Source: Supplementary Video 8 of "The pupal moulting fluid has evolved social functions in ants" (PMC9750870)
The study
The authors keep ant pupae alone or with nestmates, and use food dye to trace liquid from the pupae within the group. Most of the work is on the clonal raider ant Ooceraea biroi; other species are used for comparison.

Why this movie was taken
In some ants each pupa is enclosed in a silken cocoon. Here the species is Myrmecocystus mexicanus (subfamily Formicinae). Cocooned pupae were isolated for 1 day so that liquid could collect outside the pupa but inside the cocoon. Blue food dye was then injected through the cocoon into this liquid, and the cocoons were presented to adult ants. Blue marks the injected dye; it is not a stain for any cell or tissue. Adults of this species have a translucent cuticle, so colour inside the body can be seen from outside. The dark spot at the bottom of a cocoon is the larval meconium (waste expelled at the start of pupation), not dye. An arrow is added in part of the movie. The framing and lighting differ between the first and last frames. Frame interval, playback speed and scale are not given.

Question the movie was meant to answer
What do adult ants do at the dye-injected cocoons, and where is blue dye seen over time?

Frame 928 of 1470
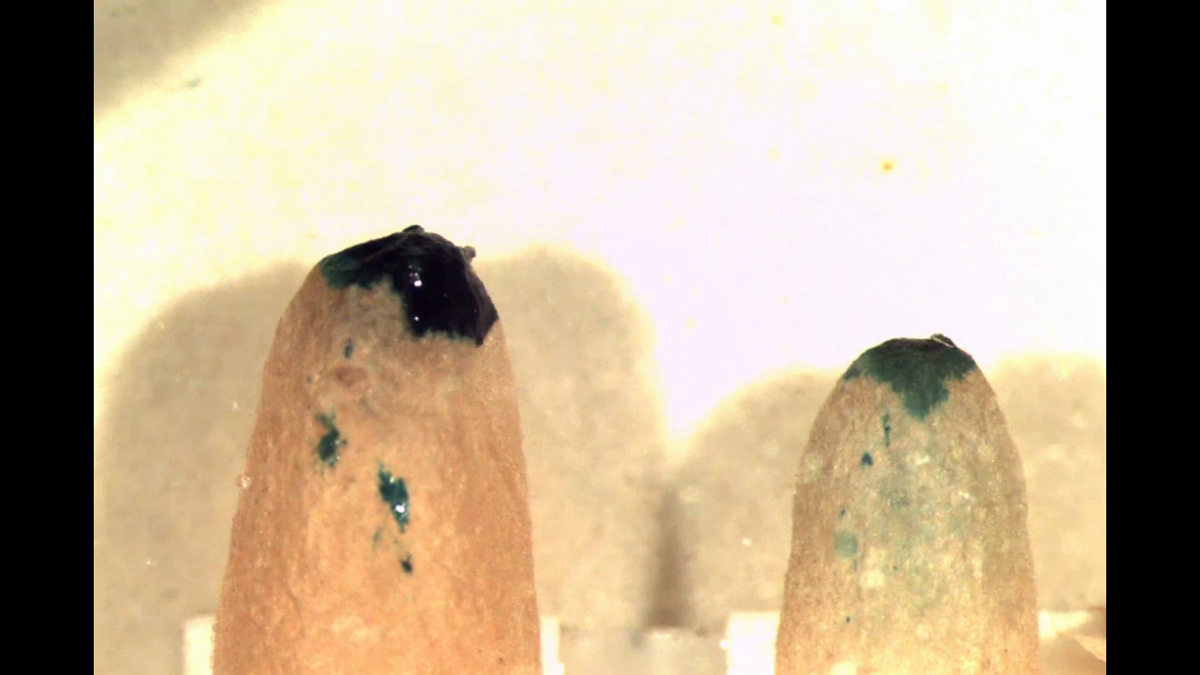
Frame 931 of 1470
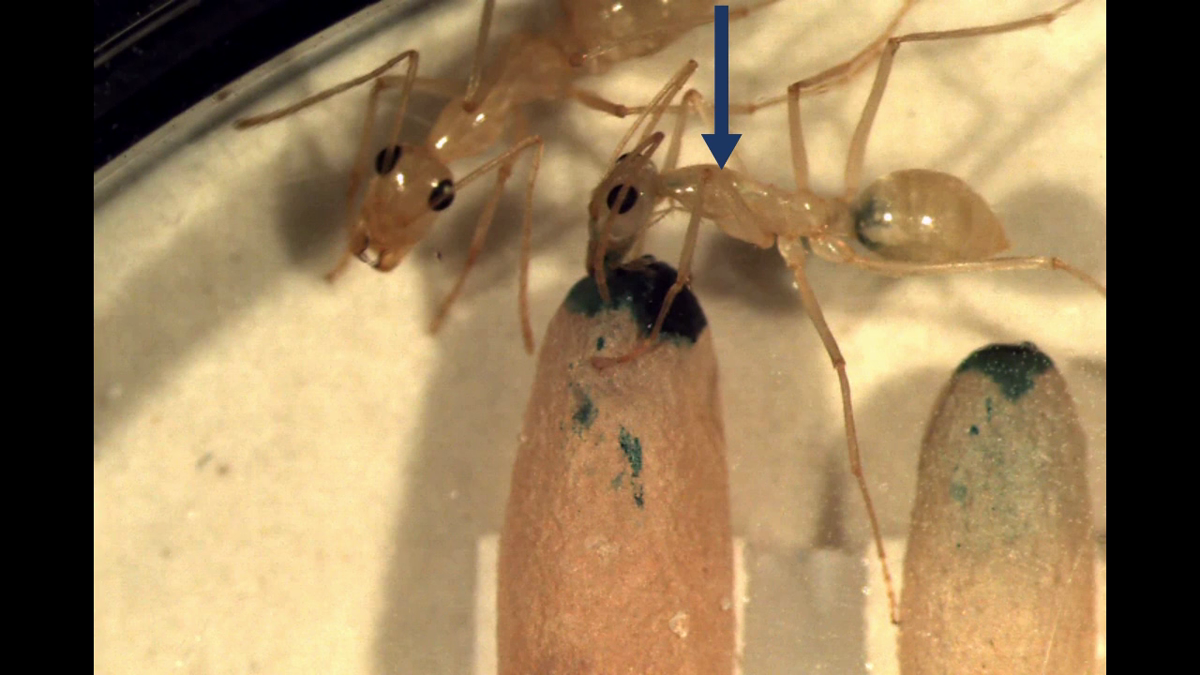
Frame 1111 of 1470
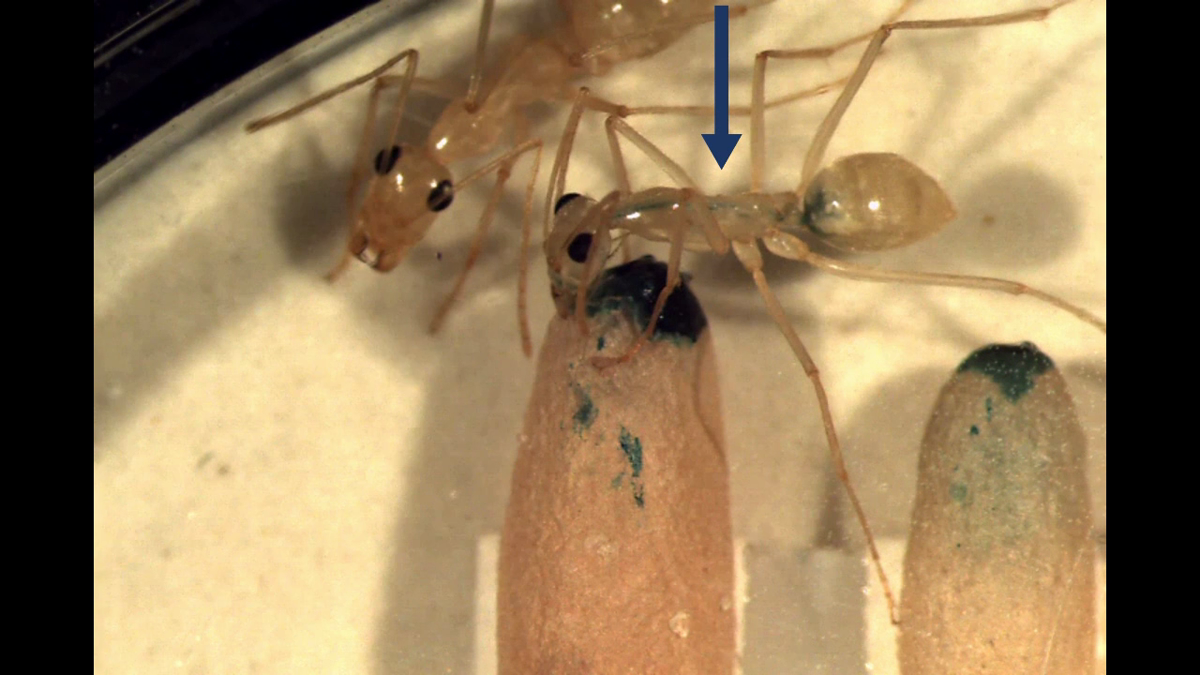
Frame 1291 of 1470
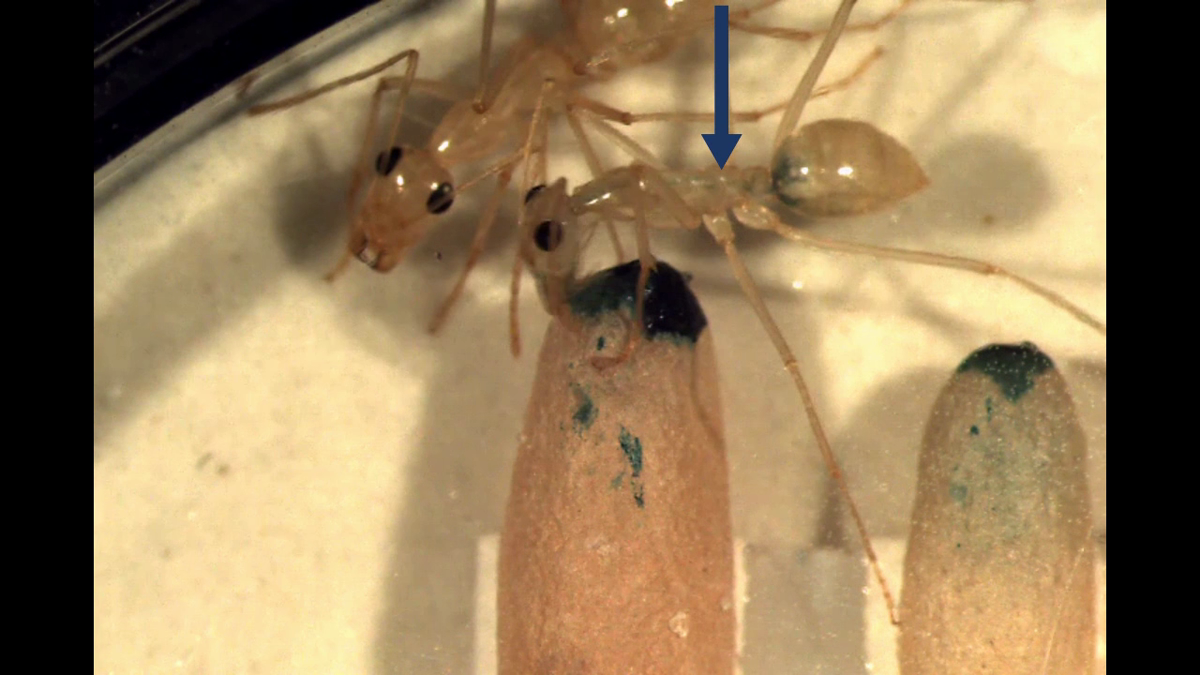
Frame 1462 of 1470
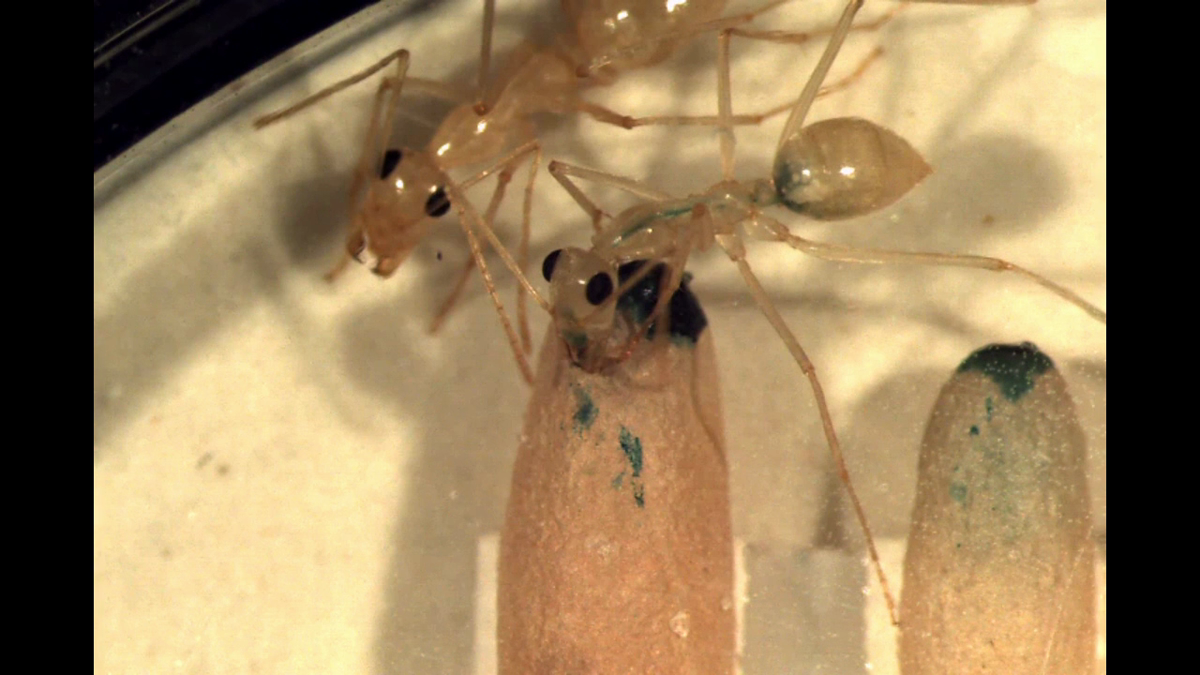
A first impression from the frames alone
The oesophagus carries dye in separate draughts, with clearing between them, while the mouth stays at the cocoon. Seen in frames: the thorax has no distinct dyed thread at 931. A thread is clear at about 1014-1054, is weak or broken around 1217-1299, and is clear again by 1462. My notes record a front-to-back order more than once. Established knowledge: the pharyngeal pump drives liquid back to the crop, and regurgitation travels the other way in the same tube. Inference: a gut full of dye, or one stained by earlier drinking, should not empty and refill, so the worker is probably swallowing during the clip. The gaps may show how fast liquid gathers from wet silk, making supply rather than pumping the limit. Thorax tilt could hide part of the thread.

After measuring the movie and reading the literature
Dye leaves a drinking ant's gullet, then returns
In one see-through ant feeding at a dyed cocoon, the blue thread in its thorax was lost once, in head-to-waist order within about ten video frames, stayed nearly absent while the mouth was over pale silk, and partly returned, which suggests that liquid was being swallowed during the clip.

A Myrmecocystus worker with a see-through body feeds at a cocoon whose fluid was dyed blue. The first reader saw the blue thread in the thorax come, go and come again, and took this as separate swallows limited by how fast liquid gathers on wet silk. One loss and one partial return are real. Repeated draughts and the limit are not shown: this is one ant and one complete clearing.

I registered the rear thorax and measured red absorbance on the thread against tissue just below it. It is near zero at 931-958, high from 1006 to 1174, near zero at 1183-1240, and about half as strong at 1294-1350. The loss goes from 0.158 at 1174 to 0.013 at 1183 while the dorsal outline and tracked highlight stay in place. The change is about twice as large in red as in blue.

The loss is ordered. Ten columns fade in sequence from mid-thorax (1176.6) to waist (about 1184.5), 0.113±0.013 frames per pixel, and the slope holds with wider spacing, with the median and with red alone. Liquid leaving for the crop would do this; regurgitation runs the other way.

Three results weaken it. Blue light, meant as a posture control, shows the same order in its six usable columns. Strips below the thread have no overall order, but their front half fades in step with it. So either dye-tinted light spreads sideways and dye absorbs some blue, or a posture or brightness change is mixed in. And the return has no order and overlaps with body shifts. The first filling looks front-first, but middle and rear are out of order and waist colour rises early.

The mouth does not simply stay in place. The head lifts at 991-1000. During most of the gap, about 1195-1267, the mouth is over pale silk, and it is back at the blue cap edge by 1285-1303. The ant was perhaps taking little dye, though weak colour is back by 1255-1276, before the mouth. What causes the gap is untested; nothing compares silk with a free drop.

The paper's legend and Extended Data Fig. 8g already show dye in the body after drinking through silk; I found no time course or direction in the passages searched. Nearest is X-ray video of a bolus passing backward through a butterfly's otherwise collapsed oesophagus. The other dye-drinking adult movie could not be measured.

So: swallowing during the clip is likely (0.8), one head-to-waist emptying is probable (0.7), and regular draughts and a supply limit are not shown. A full-rate recording from two angles, with mouth position tracked, would decide it.

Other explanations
(a) Roll, tilt or a brightness sweep hides the thread. For: body shifts at 1177 and 1276-1294; blue shows the same order in 6 of 10 columns; front half of the control strips shares it. Against: highlight and dorsal edge stay put while absorbance falls from 0.158 to 0.013; segment signal hardly follows hand-traced tilt (r -0.13 to 0.02); red change is twice blue. 0.2 as the main cause of the loss, 0.4 as a major part of the return.
(b) Legs or highlights. The foreleg crosses mid-thorax, but the rear window is clear of it in most frames and highlights were masked. 0.05.
(c) Supply through wet silk sets the interval (first reader). Untested; with one gap there is no interval to measure, and the mouth leaves the dyed cap. 0.15.
(d) Regurgitation from the crop. The loss runs head to waist, the wrong way. 0.04 for 1174-1186. Waist colour after about 1207 with a clear thorax may be crop liquid or posture; undecided.
(e) Continuous drinking of undyed fluid that washes the dye back rather than emptying the tube. Not excluded, 0.3; overlaps with the mouth-position reading.

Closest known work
Nearest: PMC1831761 (opened). X-ray video of a food bolus going backward through the thoracic oesophagus of the butterfly Pieris rapae at about 1.5 mm/s, with the tube collapsed until the bolus passes. Same: backward passage and an empty tube outside it. What is left as new: one such likely clearing seen by visible dye in an ant drinking from a cocoon.
PMC10577024 (opened): ant feeding review; formicines mostly suck, lick small drops, cephalic sucking pump. No oesophageal draughts in passages read.
PMC8478936 (opened): pharyngeal pump activity in Camponotus mus; not the oesophagus.
PMC5861067 (opened): pumping modes in drinking mosquitoes, upstream of the oesophagus.
PMC5862530 (opened): fluorescent food in translucent Camponotus sanctus at 0.5-1 Hz; crop loads, no oesophageal flow in passages searched.

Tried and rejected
Max-of-tophat kymograph: front highlights scored as dye; replaced by registered, highlight-masked measures. Front-segment series after 1040 is unreliable because path and legs shift. Filling-order fits inconsistent. Blue as a dye-free posture control failed: it shows the same order. Strips at +18 and -10 px were noisy (0.192±0.230, 6 columns; -0.278±0.135, 7 columns). Return-order fit scattered. Video 7 unusable as a repeat. Background is not a lighting control because shadows move (null ln ratio 0.13). No speed in mm/s: scale and playback rate are not given.

